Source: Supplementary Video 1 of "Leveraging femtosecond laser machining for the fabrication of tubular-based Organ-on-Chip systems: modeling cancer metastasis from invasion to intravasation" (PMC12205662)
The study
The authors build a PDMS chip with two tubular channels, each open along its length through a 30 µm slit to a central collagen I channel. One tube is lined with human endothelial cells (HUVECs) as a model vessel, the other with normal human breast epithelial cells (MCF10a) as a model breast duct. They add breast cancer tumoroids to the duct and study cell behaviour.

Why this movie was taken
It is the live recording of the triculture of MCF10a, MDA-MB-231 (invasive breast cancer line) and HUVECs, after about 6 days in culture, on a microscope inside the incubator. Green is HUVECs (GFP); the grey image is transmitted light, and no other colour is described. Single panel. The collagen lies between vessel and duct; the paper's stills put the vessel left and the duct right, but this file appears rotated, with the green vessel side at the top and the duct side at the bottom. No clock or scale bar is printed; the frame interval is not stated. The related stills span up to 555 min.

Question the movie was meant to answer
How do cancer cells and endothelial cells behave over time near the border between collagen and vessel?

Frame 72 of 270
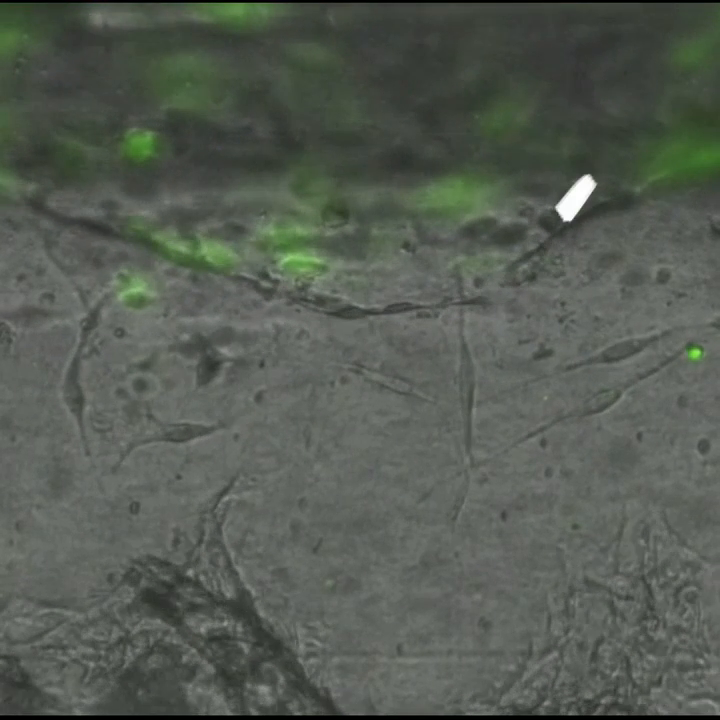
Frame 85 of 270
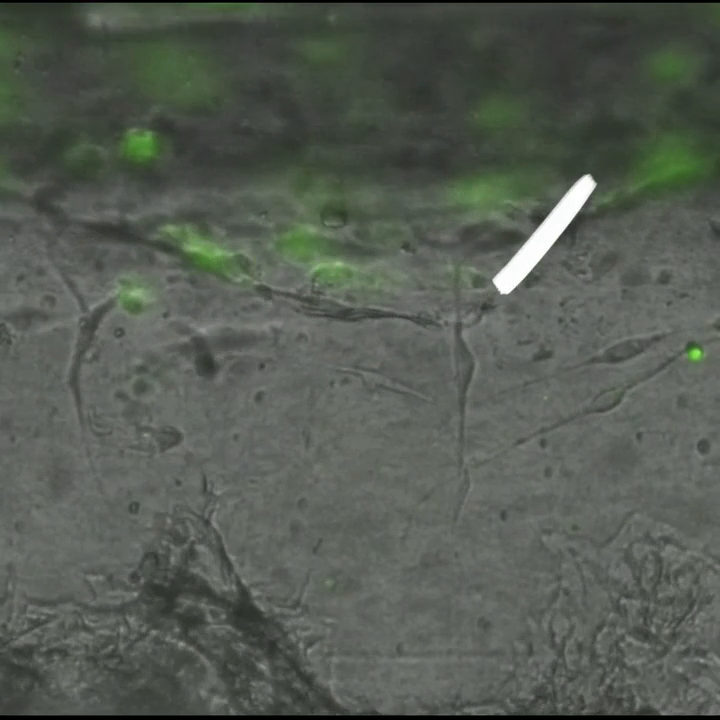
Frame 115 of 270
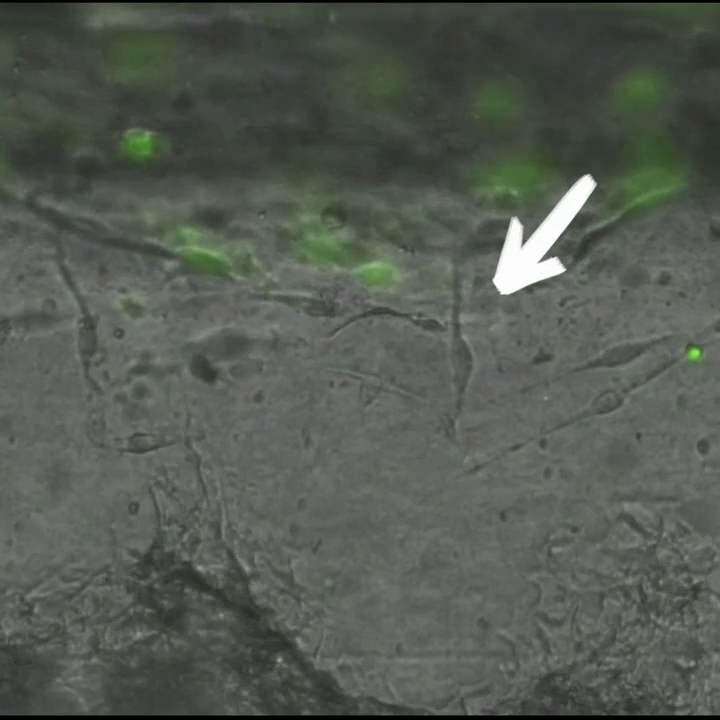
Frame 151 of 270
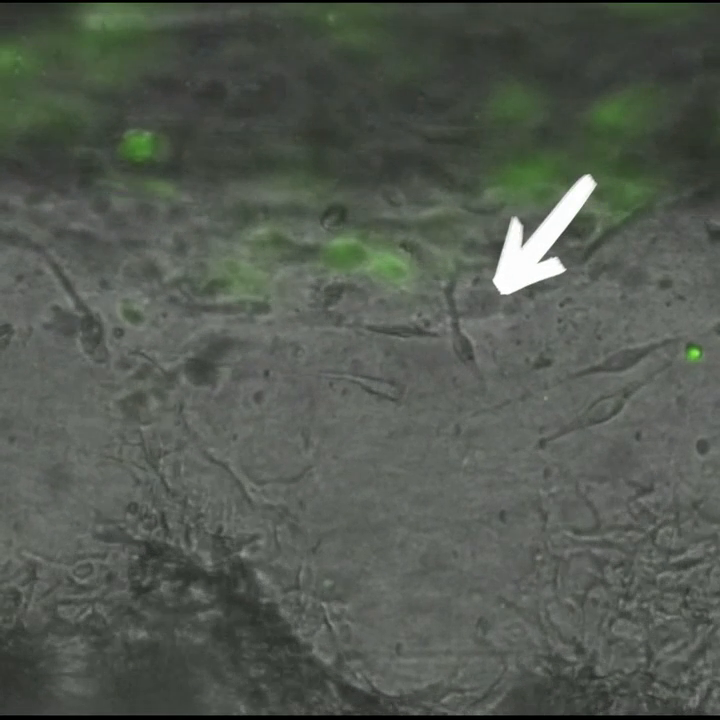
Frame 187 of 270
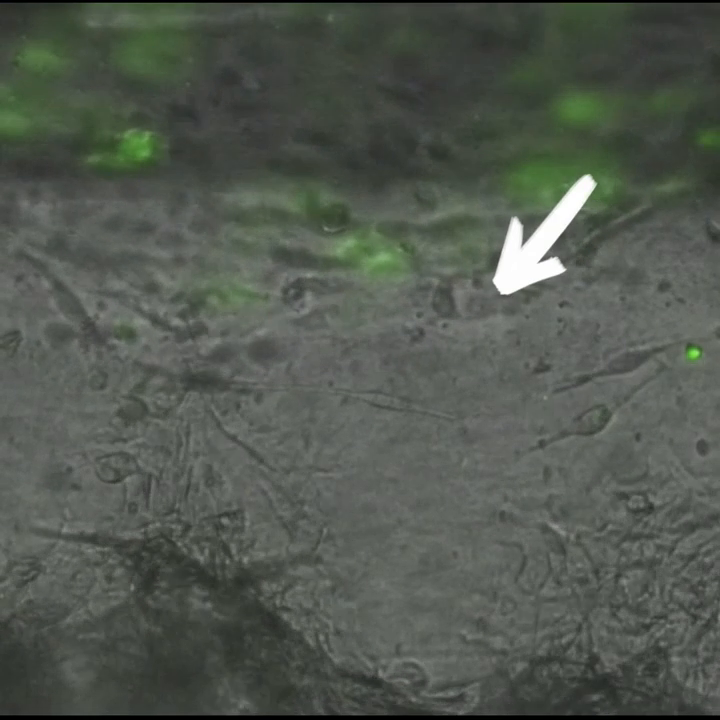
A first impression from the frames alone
A shrinking GFP remnant moves steadily from the endothelial border toward the duct. Seen: the rounded HUVEC stays in place until about frame 72, dims to a small spot by about 115, then keeps shifting duct-ward to 265. The isolated GFP spot at the far side barely moves, and the dark gel cell near the remnant stays put over roughly 72-129, so whole-field drift does not explain the early part. This runs against the vesselward travel of the spindle cells and the notes do not describe it. Inference: a GFP-negative cell may carry a piece of HUVEC it has bitten off or engulfed; a shrunken HUVEC may be crawling; or invading cells may be pulling local collagen and dragging the remnant.

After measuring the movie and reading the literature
Collagen drift accompanies a dimmed endothelial remnant
One rounded green vessel cell loses most of its fluorescence in a single time step, and its remnant then drifts about 30 µm toward the breast duct in the same direction as the gel around it, which explains about two thirds of the movement and makes dragging by the gel the likeliest main cause.

This report concerns one remnant in one movie. Without a death dye, a z-stack or labelled cancer cells, neither cell death nor engulfment can be tested directly, and gel motion explains most but not all of the path.

At the start a rounded, GFP-labelled endothelial cell sits at the collagen edge. The file contains 45 real images, each shown six times. The cell's signal falls slowly by more than half up to frame 93; then, in one real image, 68% of the rest disappears while the endothelial side and an isolated green spot hardly change. Such abrupt losses are rare, 6 of 570 green peak-intervals including this one, but the other five were not inspected. Loss of membrane integrity in an already rounded cell is the simplest reading; it is inferred.

In the same step a spindle cell that had been touching it pulls back. It gains no measurable green and the remnant stays behind, so a bite is not supported at that moment. The coincidence is a single event.

The remnant pauses until about frame 141 and then travels toward the duct, 48.5 pixels or roughly 31 µm (scale inferred). Stage drift is excluded by the isolated spot, a ring-shaped particle and a lumen cell. The gel, however, moves. Around the remnant, 80 of 84 tracked features move duct-ward, four are static and none goes the other way; the near median is duct-ward in 25 of 28 intervals and distant gel in all 28. Kymographs show the same slope. The first reader named this result in advance as favouring passive dragging.

The amounts do not match fully. Near features sum to 31 pixels and distant gel to 18, against 48.5. After frame 147 only 7 of 50 near tracks go as far as the remnant. Its speed follows near features moderately (0.57) but not distant gel (-0.06). Before the drop, its centroid shifted 21 pixels while nearby gel moved 3. So dragging is the likeliest main cause after frame 99 (70%), but a contribution from the remnant itself, or from cells crowding it late, remains open. Static debris outside the gel or a steep local gradient could also account for the gap; this was not shown.

The paper's Fig. 6 shows the cell without comment; Fig. 5 and supplementary figures 2, 3 and 5 do not show the event. Collagen contraction toward a cell mass is known (PMC7854660), and MDA-MB-231 cells deform collagen I (PMC4909212). What remains is one further instance, with a practical caution: cell paths in this recording should be corrected for gel motion.

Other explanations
1. GFP-negative cell carrying an engulfed or bitten-off piece. For: unexplained 17 px; cells crowd the spot after about 225; a spindle process touches the cell at 72-94. Against: that spindle cell gains no green (box mean 5.3 at 93, 5.1 at 99, 5.2 at 105) and the remnant stays behind when it retracts. Not excluded later on. About 12% as main cause.
2. Shrunken HUVEC crawling. For: moves further than most neighbours. Against: compact, no protrusions seen, pauses when lysed. About 10%.
3. Stage drift. Against: fixed spot, ring and lumen cell. Under 2%. A focus change is not excluded as a small contributor to slow dimming and later sharpening.
4. Bleaching for the step. Against: the fixed spot shows no step and loses about 20% by frame 97. Under 3%.
5. Different objects or depths joined in one track. Against: a compact spot in every real image; but no z-stack. About 5%.

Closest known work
Nearest: PMC7854660 (passages opened): label-free time-lapse showing collagen contracting toward a spheroid body. Same: gel moves toward a cell mass. Differs: stromal/MCF10AT1 spheroids, no vessel or remnant.
PMC4909212 (passages opened): MDA-MB-231 cells deform native collagen I. Same cell line and matrix; single cells, displacements of 2 µm or less, no vessel.
PMC7338408 (passages opened): mammary duct beside a vessel on a chip with paracrine effects on the vessel; no gel drag or endothelial remnant in the passages read.
PMC3316584 (not opened; title and abstract opening): 3D traction in invasion.
Searches for contact-associated endothelial death gave no matching paper; these cover only open titles and abstracts.
Left as new: only that one endothelial remnant drifts with gel in this duct-vessel chip.

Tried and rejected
Windowed phase correlation agreed mostly in direction but mixes cells with gel. Single kymograph-stripe fits near the remnant (44.5 and 46.8 px) have minimum step correlations of 0.09 and 0.28 and are dropped as evidence of equal distance; cleanly matched stripes move only 18-27 px, one near the duct only 4.8. Correlations of cumulative paths (0.8-0.99) are expected of any two monotone drifts and are not used. GFP transfer to the touching spindle cell: tested, not seen. Far gel as a predictor of remnant speed: failed (-0.06). The first script failed for memory.

